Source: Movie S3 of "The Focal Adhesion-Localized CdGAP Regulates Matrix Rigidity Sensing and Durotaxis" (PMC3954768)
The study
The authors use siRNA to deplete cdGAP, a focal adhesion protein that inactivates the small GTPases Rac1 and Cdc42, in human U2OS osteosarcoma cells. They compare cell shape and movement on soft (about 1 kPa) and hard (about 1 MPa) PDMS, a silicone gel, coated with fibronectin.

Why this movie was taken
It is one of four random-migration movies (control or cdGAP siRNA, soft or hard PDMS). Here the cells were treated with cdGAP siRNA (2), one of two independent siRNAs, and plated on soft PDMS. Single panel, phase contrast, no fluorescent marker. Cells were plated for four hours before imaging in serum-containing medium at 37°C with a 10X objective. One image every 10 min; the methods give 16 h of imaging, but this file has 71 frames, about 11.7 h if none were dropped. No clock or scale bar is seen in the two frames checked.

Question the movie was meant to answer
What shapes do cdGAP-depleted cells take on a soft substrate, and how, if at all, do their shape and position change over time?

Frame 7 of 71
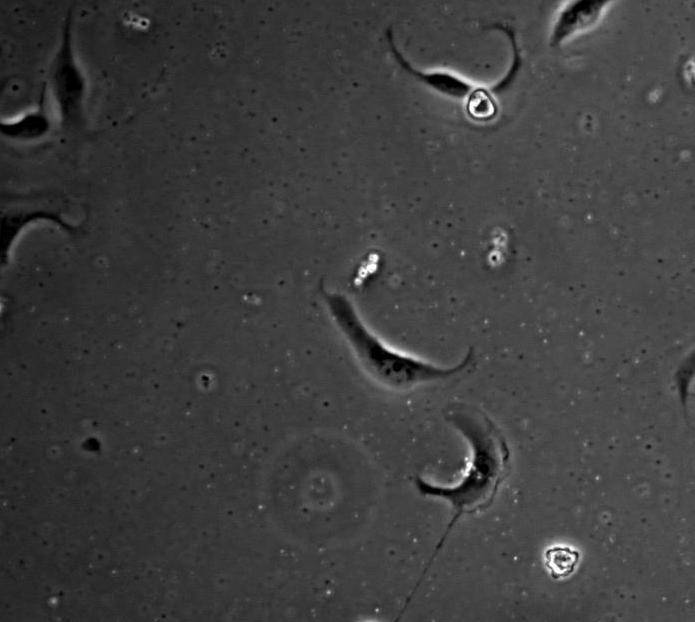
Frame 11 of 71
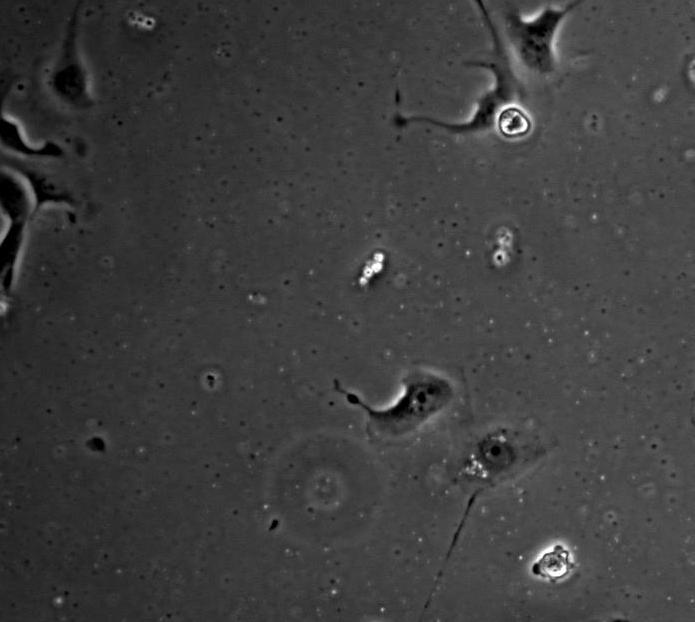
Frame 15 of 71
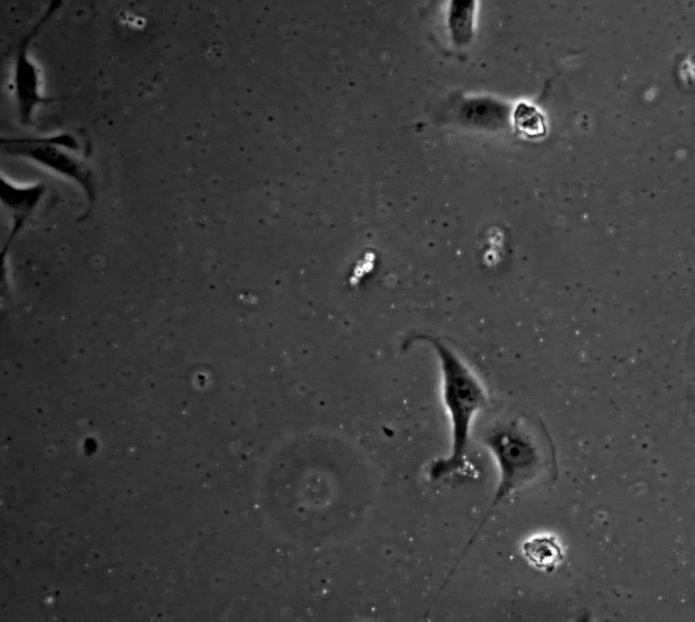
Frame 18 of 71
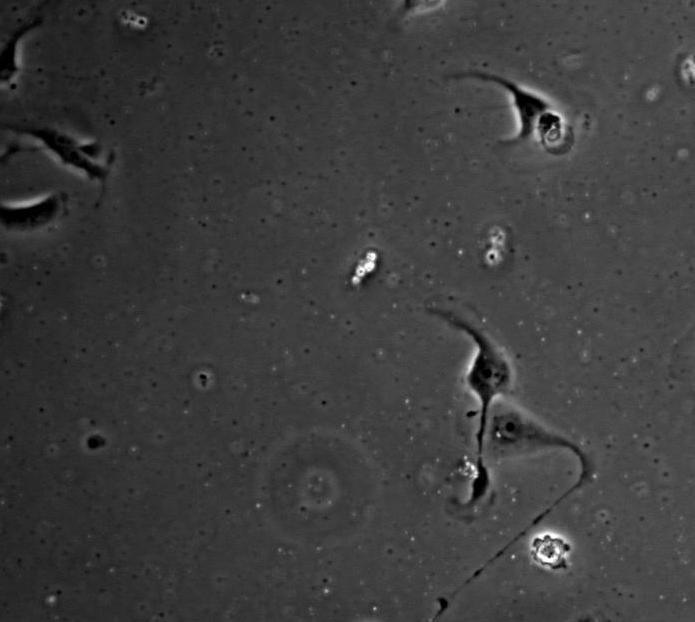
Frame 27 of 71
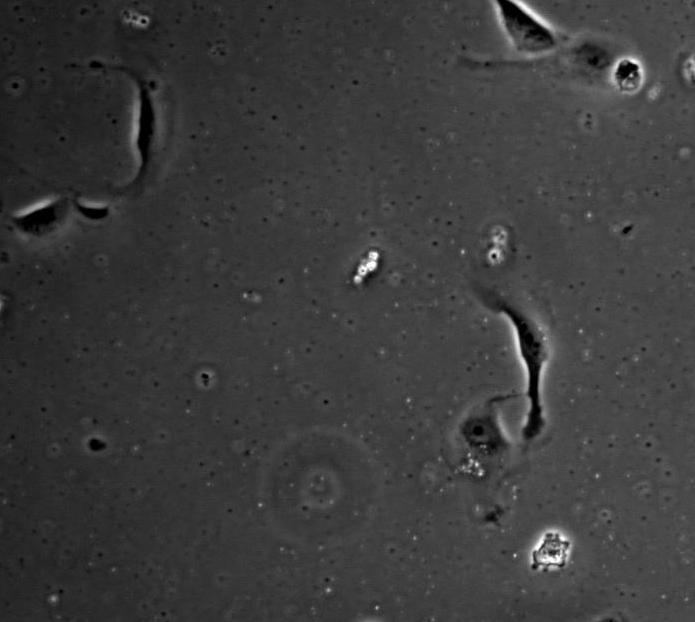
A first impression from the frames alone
Tiny dark bodies cross open gel faster than the cells, possibly self-propelled cytoplasmic fragments. Seen: a speck far smaller than a cell shifts diagonally by similar steps between frames 9, 11 and 13, while surrounding debris stays fixed. A similar speck does the same between frames 25, 27 and 29, leaving toward the right. Each step is several times the distance the upper-left crescent covers in the same time. A speck beside the central cell's neck around frames 17-21 could be the same object pausing, but that identity is a guess. Known: anucleate fragments of some motile cells can crawl on their own. Inference: tail tips shed by these cells may become motile fragments. The shared direction of the two runs is a warning, because loose debris drifting in a convection current would look the same. The notes do not mention these objects.

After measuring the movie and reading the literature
Fast dark specks are probably debris, not crawlers
One tiny dark body crosses the field several times faster than a neighbouring cell, but its fixed outline, random turning and steady one-way path, plus similar specks all drifting the same way in a control movie, suggest it is loose debris carried over the gel rather than a crawling piece of cell.

Cells that drag long tails may shed pieces, and pieces of some cells can crawl without a nucleus. The first reader asked whether specks crossing open gel in this movie were such pieces.

First, what could not be settled. Only one speck is free in S3, so whether its neighbours drift with it cannot be tested there. Phase contrast cannot say what it is made of. Its fixed outline proves little: two probable cell remnants, seen at the same scale, keep their outline as well (0.90-0.98).

The movement itself is real. In every frame, the reader's two specks become what is very probably one comma-shaped body. It enters at frame 9, is held beside the central cell from about frame 17 to 22, and leaves to the upper right by frame 29. It covers 41 px per 10 minutes in both runs, along nearly the same heading. One crescent cell, measured later in the movie, covers 7-14 px.

It does not look like a known crawler. Moving keratocyte fragments take a crescent form. Here the long axis points anywhere relative to travel: order 0.17, where a body held across its path would give about -0.68. This counts against a crescent-shaped crawler, but not against a compact one.

The control movies carry most of the weight. In S1, control cells on soft gel, five of five clean tracks go left and down, and 17 of 17 simultaneous step pairs agree within 90 degrees, median 18. Because steps from different times agree in 85% of pairs, the evidence is for a steady common direction, not shared bursts. Some bodies are plainly odd shapes, such as a Y, a ring and a bent rod. The rod swings in place, is released, travels about 200 px and catches again. S2, control cells on hard gel, has one round traveller. So such travel needs neither cdGAP loss nor soft gel.

Evidence against is also on record. Five other S1 tracks, two of them heading upward, were set aside as possible mislinks, and a second S2 track has a different heading. S1 fluctuations also correlate at a lag of four frames. Of two remnants in S3, one stayed and one shifted 27 px beside a cell. No case was found in S4, S9 or S10, a weak search.

All five figures and the passages read do not mention these bodies. Passive debris is the best reading, about 87%; that the S3 body is the same kind as those in S1 is inference.

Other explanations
Self-propelled anucleate fragment, about 6%. For: persistence (2 of 2 runs), focus, dark like cytoplasm, cells here shed pieces, and fixed outline does not exclude it (remnants also keep theirs). Against: long axis is not held across the path as in a crescent crawler (1 of 1 body), no lamella seen at 10X, similar travel in control cells. A compact fragment gliding without alignment is not excluded.
Contaminating motile microbe or protist, about 5%. For: persistent travel. Against: one shared direction in 5 of 5 S1 tracks and a rod that is held, released and held again.
Pure Brownian motion, about 1%: explains turning; straightness 0.93-0.99 over 8 and 5 steps speaks against it.
Stage or registration artefact, below 1%: background specks stay put while it moves.
Remnant comparison is mixed: of 2 probable remnants followed in S3, one stays (net 3 px in 15 frames); the other, beside a cell, shifts net 27 px at median 4.4 px per frame. So shed pieces do not all stay still, though neither moves like the speck.

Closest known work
Nearest opened: PMC5206284 (passages), which cites detached keratocyte lamellipodial fragments that crawl and become crescent-shaped when moving. Same: a small body without a nucleus crossing a flat surface would fit that kind. Differs: this body is a comma at random angles to its path, its lack of nucleus is unproven, and propulsion is not shown.
PMC2645504 (passages opened): model of crawling and cytofission, citing fragments torn from large cells and moving keratocyte fragments. Same possible origin; no drifting bodies.
Not opened, search result only: PMC12341899 and PMC6841717 (enucleated cell migration); PMC11187097 (migrasomes).
Searches found no paper on drifting debris in such movies; that it is common is general laboratory knowledge. Nothing is left as new.

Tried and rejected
Dropped as proof: outline rigidity (remnant controls score as high) and S1 fluctuation correlation (lag 4 also scores).
The automatic linker missed the S3 body and returned one false S3 track (frames 41-56, joining cell tails); the body was followed from hand-placed seeds. Of 10 directed S1 tracks, 5 were kept by appearance as single bodies; 5 were set aside, including 2 with upward headings (93 and 68 degrees) that would run against a common leftward drift if real and may be mislinks. The earlier 44-pair, 21-degree, 86% figure used all 10; the clean figure is 17 pairs, 18 degrees, 17 of 17. A second S2 track (frames 54-61, heading 84 against -53 for the first) and the S4 track (frames 11-29) were not verified by eye; if the S2 one is real, S2 has no single direction.
Frames 18-22, beside the cell, were left out of speed statistics.
A tail tip rounds into a small crescent at frames 69-71; it moves about 11 px from 70 to 71 and the film ends, so crawling is untested.

